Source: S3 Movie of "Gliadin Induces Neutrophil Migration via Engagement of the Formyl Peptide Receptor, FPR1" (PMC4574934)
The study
The authors ask how neutrophils take part in the early response to gliadin, the component of gluten that triggers celiac disease, using mice and isolated mouse and human neutrophils.

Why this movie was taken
It tests mouse neutrophils directly, outside the animal. Neutrophils isolated from the bone marrow of C57BL/6 mice were placed in an EZ-TAXIScan chamber, a device for watching cell movement relative to a stimulus, at 37°C. Three panels: upper, water put through the same pepsin/trypsin (PT) digestion, negative control; middle, fMet-Leu-Phe (methods: 100 nM), a classical neutrophil chemoattractant, positive control; lower, PT-digested gliadin (methods: 1 mg/mL). The images are greyscale and no fluorescent marker is described for this assay. Frames every 15 s; the methods give 30 min recordings, but the exact span of this file is not stated. No clock or scale bar is visible in the frames supplied, and the side holding the stimulus is not stated.

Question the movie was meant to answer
Do mouse neutrophils move in response to PT-gliadin, and how does their behaviour compare with that in the two controls?

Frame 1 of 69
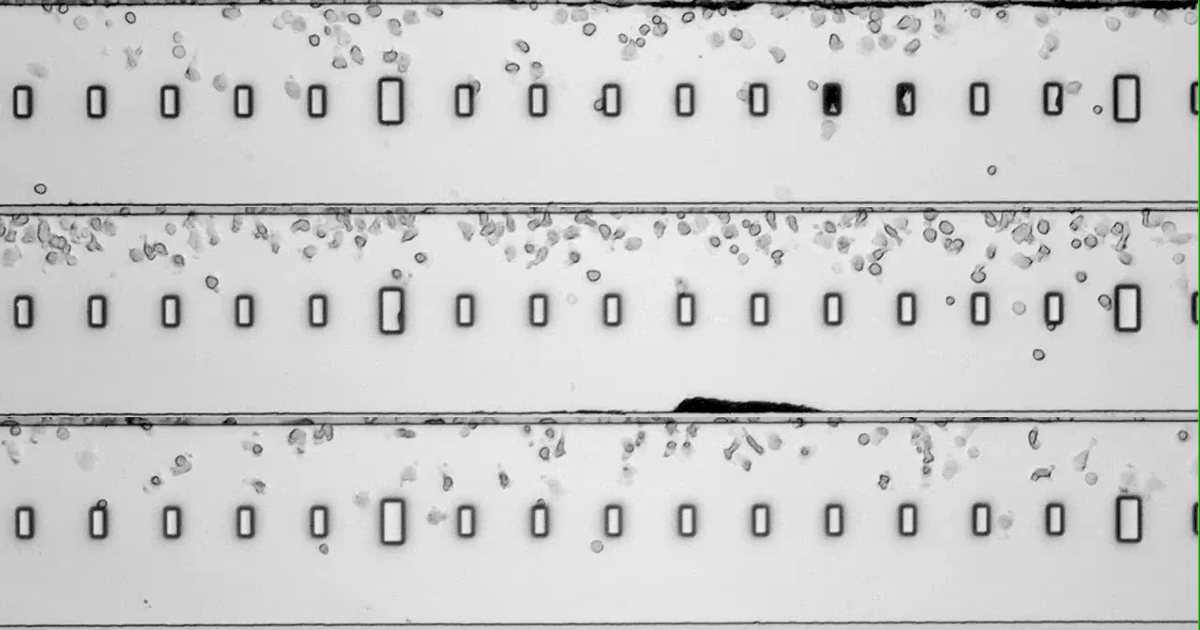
Mouse bone-marrow neutrophils sit in three parallel channels, most of them along one long edge. That edge is probably where they were loaded, with the stimulus diffusing from the opposite side, although the stimulus side is not stated. Neutrophils are known to read chemoattractants through G-protein-coupled receptors. fMet-Leu-Phe engages formyl peptide receptors, and Gi signalling then drives Rac- and Arp2/3-dependent actin assembly at a leading edge while myosin II contracts the rear. A cell that senses a gradient should therefore polarize and crawl persistently up it, whereas an activated cell without directional information would polarize but wander. The experiment asks whether digested gliadin evokes either behaviour, compared with digested water and fMet-Leu-Phe.

At this moment the far half of each channel, beyond the row of pillars, is nearly empty, so little net crossing has occurred. The cells are already mixed in state: some are compact and round, so probably resting or weakly attached, while others are flattened or irregular. Several cells in the gliadin channel are elongated with tapered ends, which suggests polarization, but a single frame cannot show movement or its direction. The fMet-Leu-Phe channel starts with the most cells, so later comparisons should consider the fraction that migrates rather than raw numbers.

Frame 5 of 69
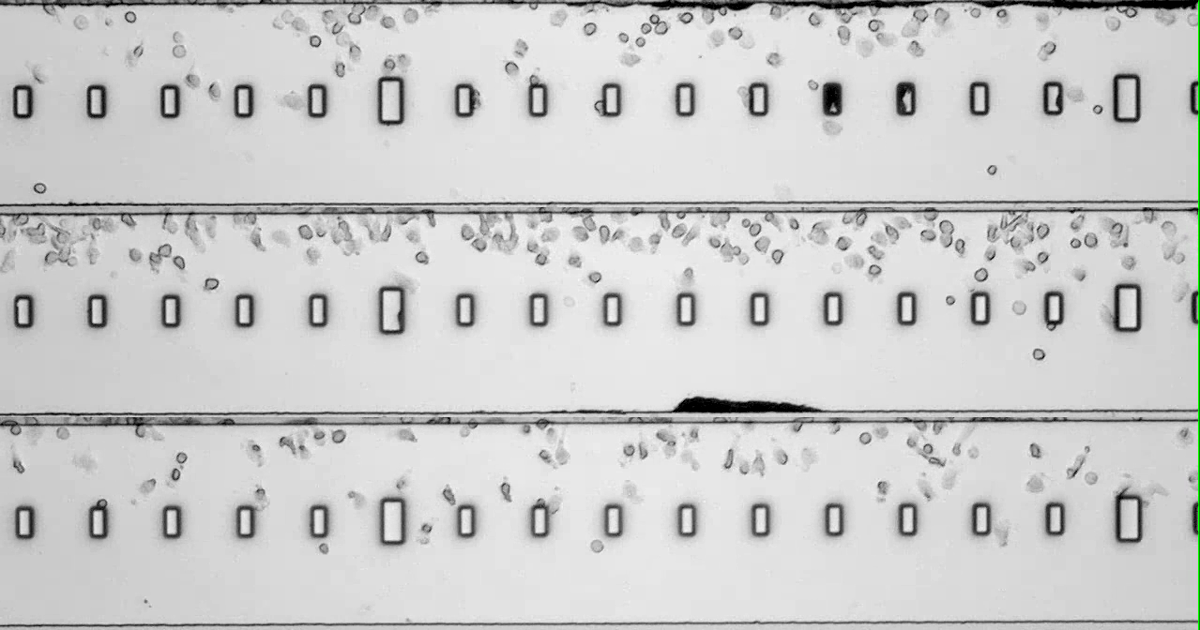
Over this minute the neutrophils remodel their shape and begin short-range crawling, but no channel yet shows a wave of cells crossing the pillars. The clearest polarized movement is in the PT-gliadin channel. Two tapered cells advance a little toward the pillars while keeping their elongated form, and a broad, flat cell slides down beside a pillar. This fits actin-driven protrusion at a front and contraction behind, though neither is labelled.

With fMet-Leu-Phe, many cells near the loading edge lengthen or spread, while several round cells barely move. One flattened cell beside a pillar narrows and draws back toward the loading edge, so not all motion there is forward. The water channel has a few spreading or shifting cells too, showing baseline motility, but most stay compact.

Gliadin's early lead is tentative: its cells were already elongated at the start, and a minute is too short to separate chemotaxis from faster random crawling. The fMet-Leu-Phe gradient may also still be forming.

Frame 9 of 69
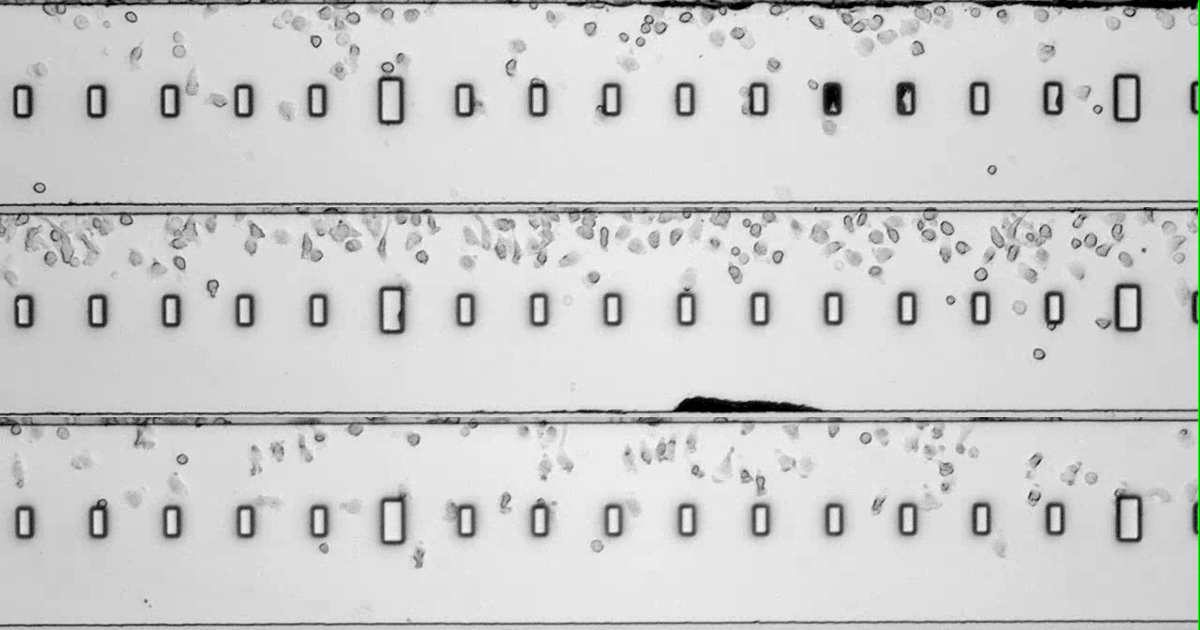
Neutrophils in both stimulated channels now show clearer front-rear polarity, and many of those fronts face the pillars. With fMet-Leu-Phe, cells leaving the loading edge trail thin tails back to it while their broader ends advance, so the crowded band loosens and spreads a little. The tails probably mark rears still stuck to the surface, released as myosin contracts. Nearly all these cells remain short of the pillars, and many round ones stay put.

PT-gliadin cells adopt the same shape: near the middle of the channel, a narrow cell opens into a fan-like front with its tail toward the loading edge. Beside the large pillar, one cell moves about two body lengths and passes the row, while one of the tapered cells noted earlier reaches a pillar and flattens against it. Water-channel cells mostly shift or reshape in place.

The shared orientation hints at direction sensing, but cells leaving a crowded edge can only spread inward, so biased dispersal remains possible.

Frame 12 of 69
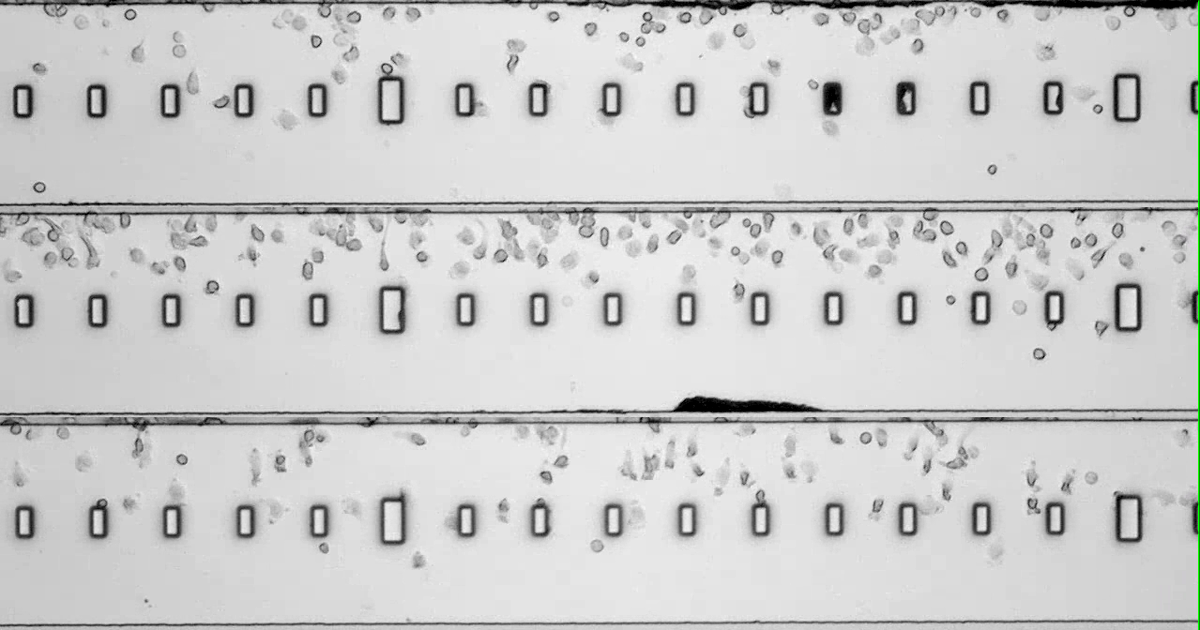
The neutrophils in both stimulated channels keep crawling inward, but as individuals rather than as a wave. In the PT-gliadin channel, a narrow cell reaches a pillar, stretches against it and then compacts into a rounder shape, while another near the next cluster advances toward the row. More elongated cells extend into the space behind them, so the response is recruiting cells beyond the early movers. Few gain ground past the pillars, and a round neighbour stays put throughout.

With fMet-Leu-Phe, one cell moves steadily about a body length toward the pillars, and another advances while its rear stays anchored as a long, thin tail. That stretching suggests front protrusion is outpacing rear detachment, probably through persistent integrin adhesion, which is not labelled here.

Most water-channel cells change little, but one flat cell crawls through the gap beside a pillar and clears the row, so spontaneous motility alone can carry a neutrophil across. Passive flow is an unlikely cause of any of this travel, because round cells beside the movers do not shift. Shared inward travel favours directed migration, but these short paths cannot exclude stimulated random crawling away from the loading edge.

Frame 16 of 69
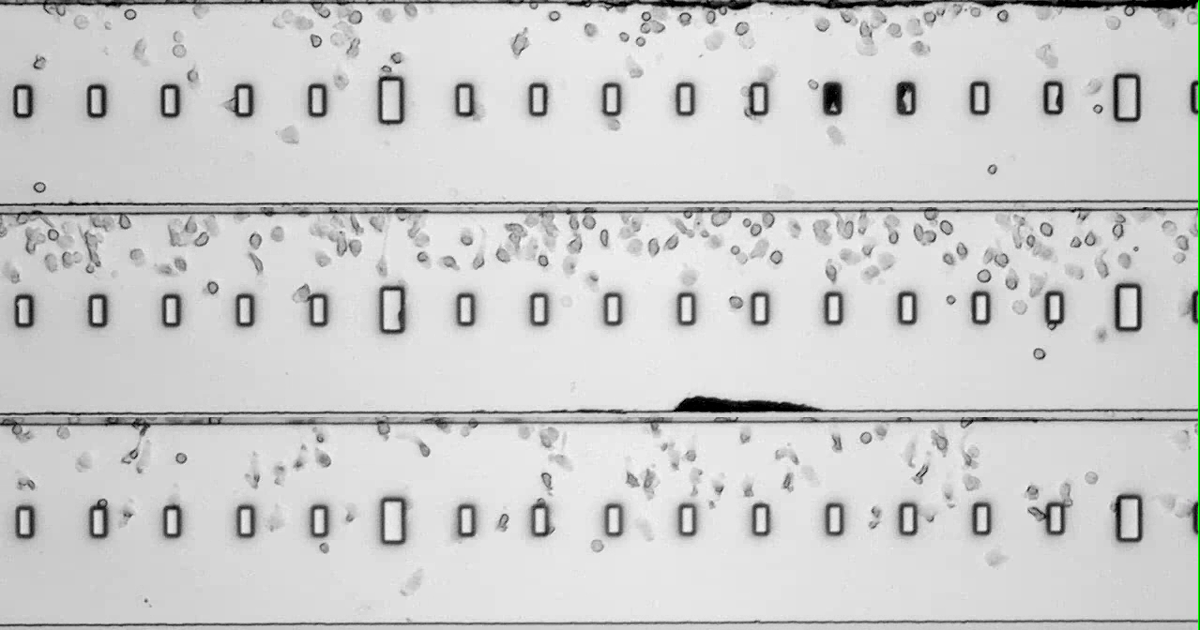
Neutrophils in both stimulated channels keep crawling by cycles of spreading, narrowing and pulling forward, but not every cycle gains ground. The most advanced PT-gliadin cell, already past the large pillar, spreads thin and lengthens, and carries itself more than a body length further, to about halfway between the row and the far wall. Between nearby pillars, another condenses from a faint, flat shape into a narrow one, and a third draws out from the loading edge as an elongated body.

With fMet-Leu-Phe, one cell reaches a pillar and spreads against it. The long-tailed cell near the large pillar hardly advances, which supports the idea that a stuck rear limits its speed. A flat neighbour narrows and slides sideways along the channel, so polarity does not guarantee a straight path inward.

In water, a flattened cell emerges beyond a pillar, and the one that had already cleared the row moves about a body length further out. Spontaneous motility therefore gives a background of crossing, and only a larger, sustained migrating fraction would separate chemotaxis from it.

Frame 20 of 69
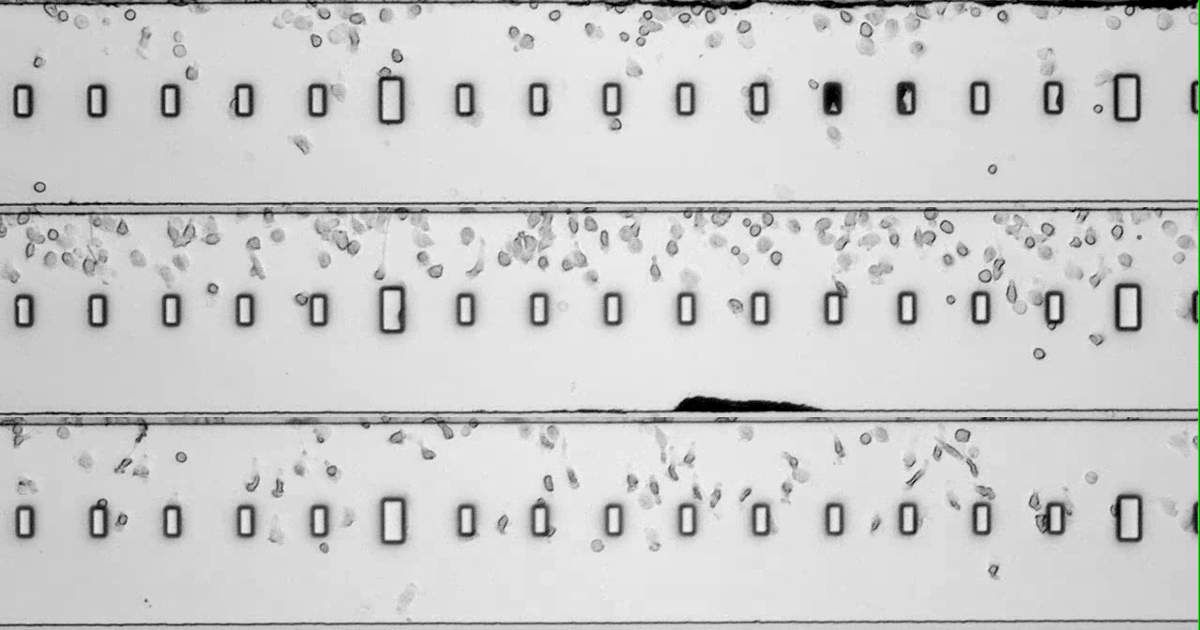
The neutrophils now show better persistence: some hold one front and keep heading inward instead of reshaping and stalling. The foremost PT-gliadin cell is the clearest case. It adds another body length and is now about two thirds of the way from the pillars to the far wall, where it has no crowd behind it to push it on. Beyond the pillars, another flat cell condenses and edges outward. Nearer the loading edge, a faint, spread cell gathers into a compact front with a trailing tail, then moves about a body length inward, and several elongated neighbours share that orientation. Probably Rac-driven protrusion is becoming confined to one pole while RhoA-myosin contraction pulls in the rest, though neither is labelled. A cell between pillars reshapes without progress, so polarity alone does not guarantee travel.

With fMet-Leu-Phe, one compact cell lengthens, draws out a tapered rear and advances about one and a half body lengths toward the pillars without reversing. The long-tailed cell beside the large pillar gains only a little, as expected if its rear still adheres.

One water-channel cell past the pillars also creeps outward, so background motility persists. Sustained inward paths strengthen the case for directed migration in both stimulated channels, but only for a minority of cells.

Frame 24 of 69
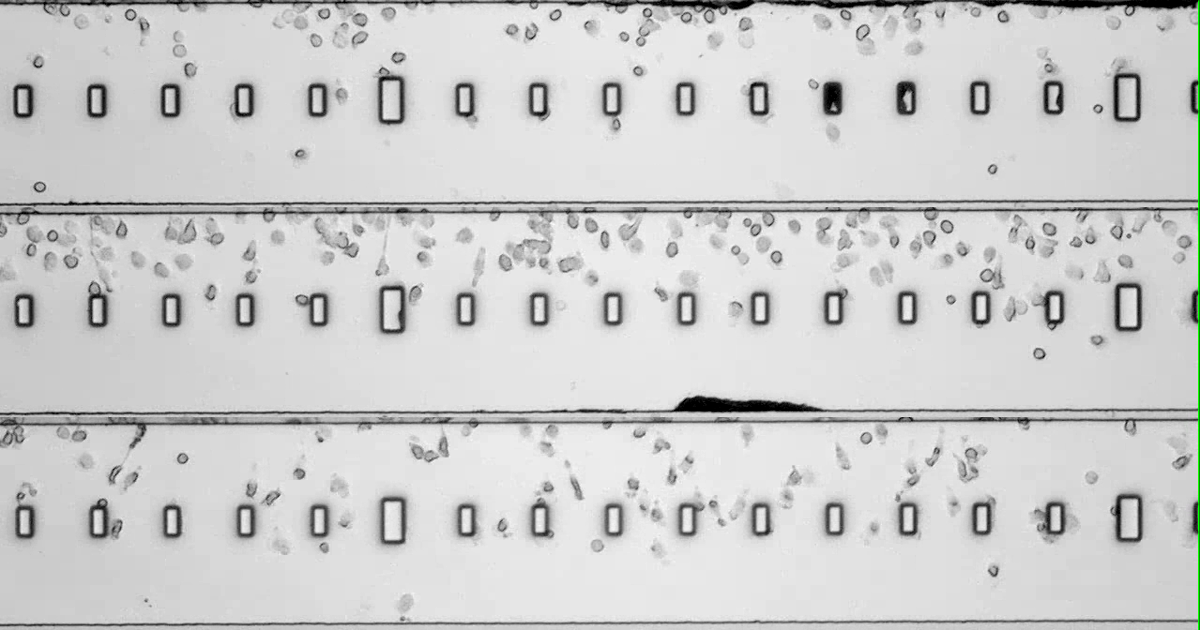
Neutrophils in both stimulated channels are still turning repeated shape change into inward travel, and the fMet-Leu-Phe channel now looks more active than before. There, a cell near the large pillar narrows and glides step by step to its side, and a slender one farther along enters the gap between two pillars, about a body length on. Another spreads a broad front and then condenses as it nears the row, consistent with protrusion followed by rear retraction. Most cells behind them remain near the loading edge.

In the PT-gliadin channel, one cell stretches into a thin body with its tail lagging as its front moves toward the pillars, while a neighbour rounds up against a pillar. The foremost cell, far beyond the row, slows as it closes on the far wall. Nearer the loading edge, three cells draw close together. Neutrophils can attract one another with LTB4, but chance meeting or adhesion could equally explain this small group.

The water-channel cell that had crept beyond the pillars now becomes round and compact, so its spontaneous crawling seems to have paused. That contrast favours stimulated motility, but does not yet establish gradient sensing.

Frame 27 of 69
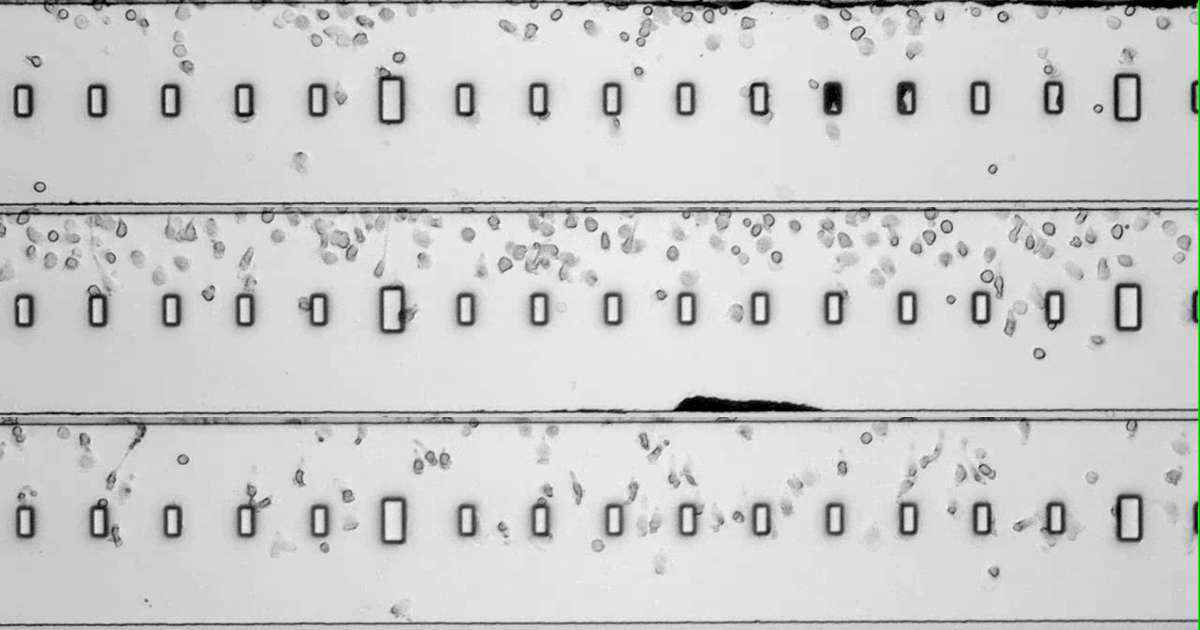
The neutrophils keep polarizing, and one PT-gliadin cell now completes the journey: it reaches the far wall about four and a half minutes after clearing the pillars. Behind it, the three grouped cells advance a little side by side, each with a compact front toward the pillars and a thin tail toward the loading edge. Their parallel alignment fits a shared directional cue better than mutual attraction, although LTB4 relay or common adhesion remains possible. Nearby, a compact cell draws out toward a pillar, and two others flatten into broad shapes as they approach the row, probably as actin-driven protrusion spreads them over the surface.

With fMet-Leu-Phe, the slender cell in the gap keeps its tail toward the loading edge and pushes its front out past the row, so the positive control also produces a crossing. Another cell slides against the side of the large pillar, while a narrow neighbour pulls in its leading tip and widens without gaining ground. The long-tailed cell stays tethered, so rear release still appears limiting.

The rounded water-channel cell spreads again and edges outward, so its pause was brief. Background crawling therefore continues, and gradient sensing remains unproven.

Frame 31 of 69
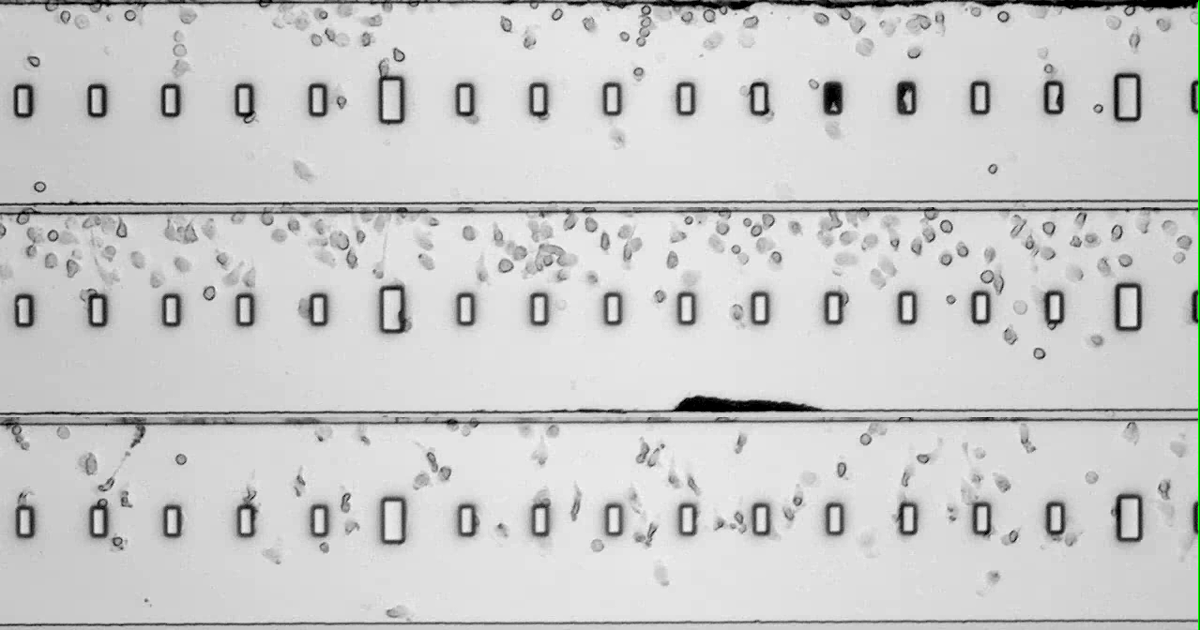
In the gliadin channel, neutrophils continue inward as independent crawlers, and the side-by-side trio now breaks step. Its outer cells advance about a body length while the middle one lags, stretching between its front and a thin tail toward the loading edge. Their shared heading without shared speed fits individual cells following a common cue better than a bound cluster, though it does not rule out LTB4 relay. A slender cell slips steadily into the gap between pillars, and a closely spaced pair pulls past the row. The cell at the far wall spreads along it, and a second, thin cell is following it across the open space beyond the pillars.

With fMet-Leu-Phe, the cell in the gap clears the row but then begins to round up, so its crawl stops within about a body length of the pillars. Cells near the loading edge reshape and make short advances, and most remain short of the row, so the positive control is not outpacing gliadin. One water-channel cell beyond the row still creeps outward while most stay put, so the contrast remains one of responding fraction and distance rather than absolute presence of movement.

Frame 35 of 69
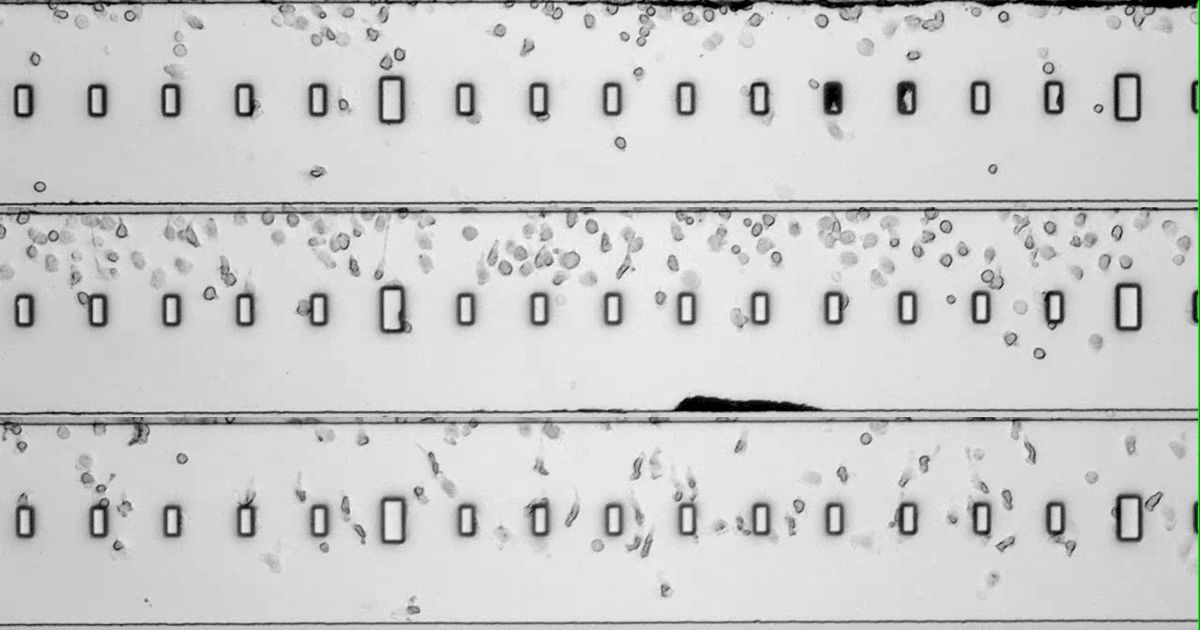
In the PT-gliadin channel, rear release now accompanies forward travel. The long tail that tied one neutrophil almost to the loading edge shortens and disappears within the minute, while a mid-channel cell gathers its faint, fan-shaped body into a compact front and moves inward. The pair past the pillars lengthens and gains a little more ground, the slender cell creeps on through its gap, and the second far traveller adds about a body length toward the far wall. Myosin-driven retraction probably supplies the rear step.

Progress is still uneven: beside the large pillar, one cell rounds up as its neighbour flattens, and an elongated cell behind them stays put.

With fMet-Leu-Phe, overlapping cells separate and one narrows into a tapered crawler, but the long-tailed cell remains tethered, the one that crossed is now round and still, and most stay short of the row.

In water, two flat cells beyond the row also condense, with little travel. Flattening and rounding is therefore baseline behaviour; sustained elongation with net inward travel better marks the gliadin response, though gradient sensing remains unproven.

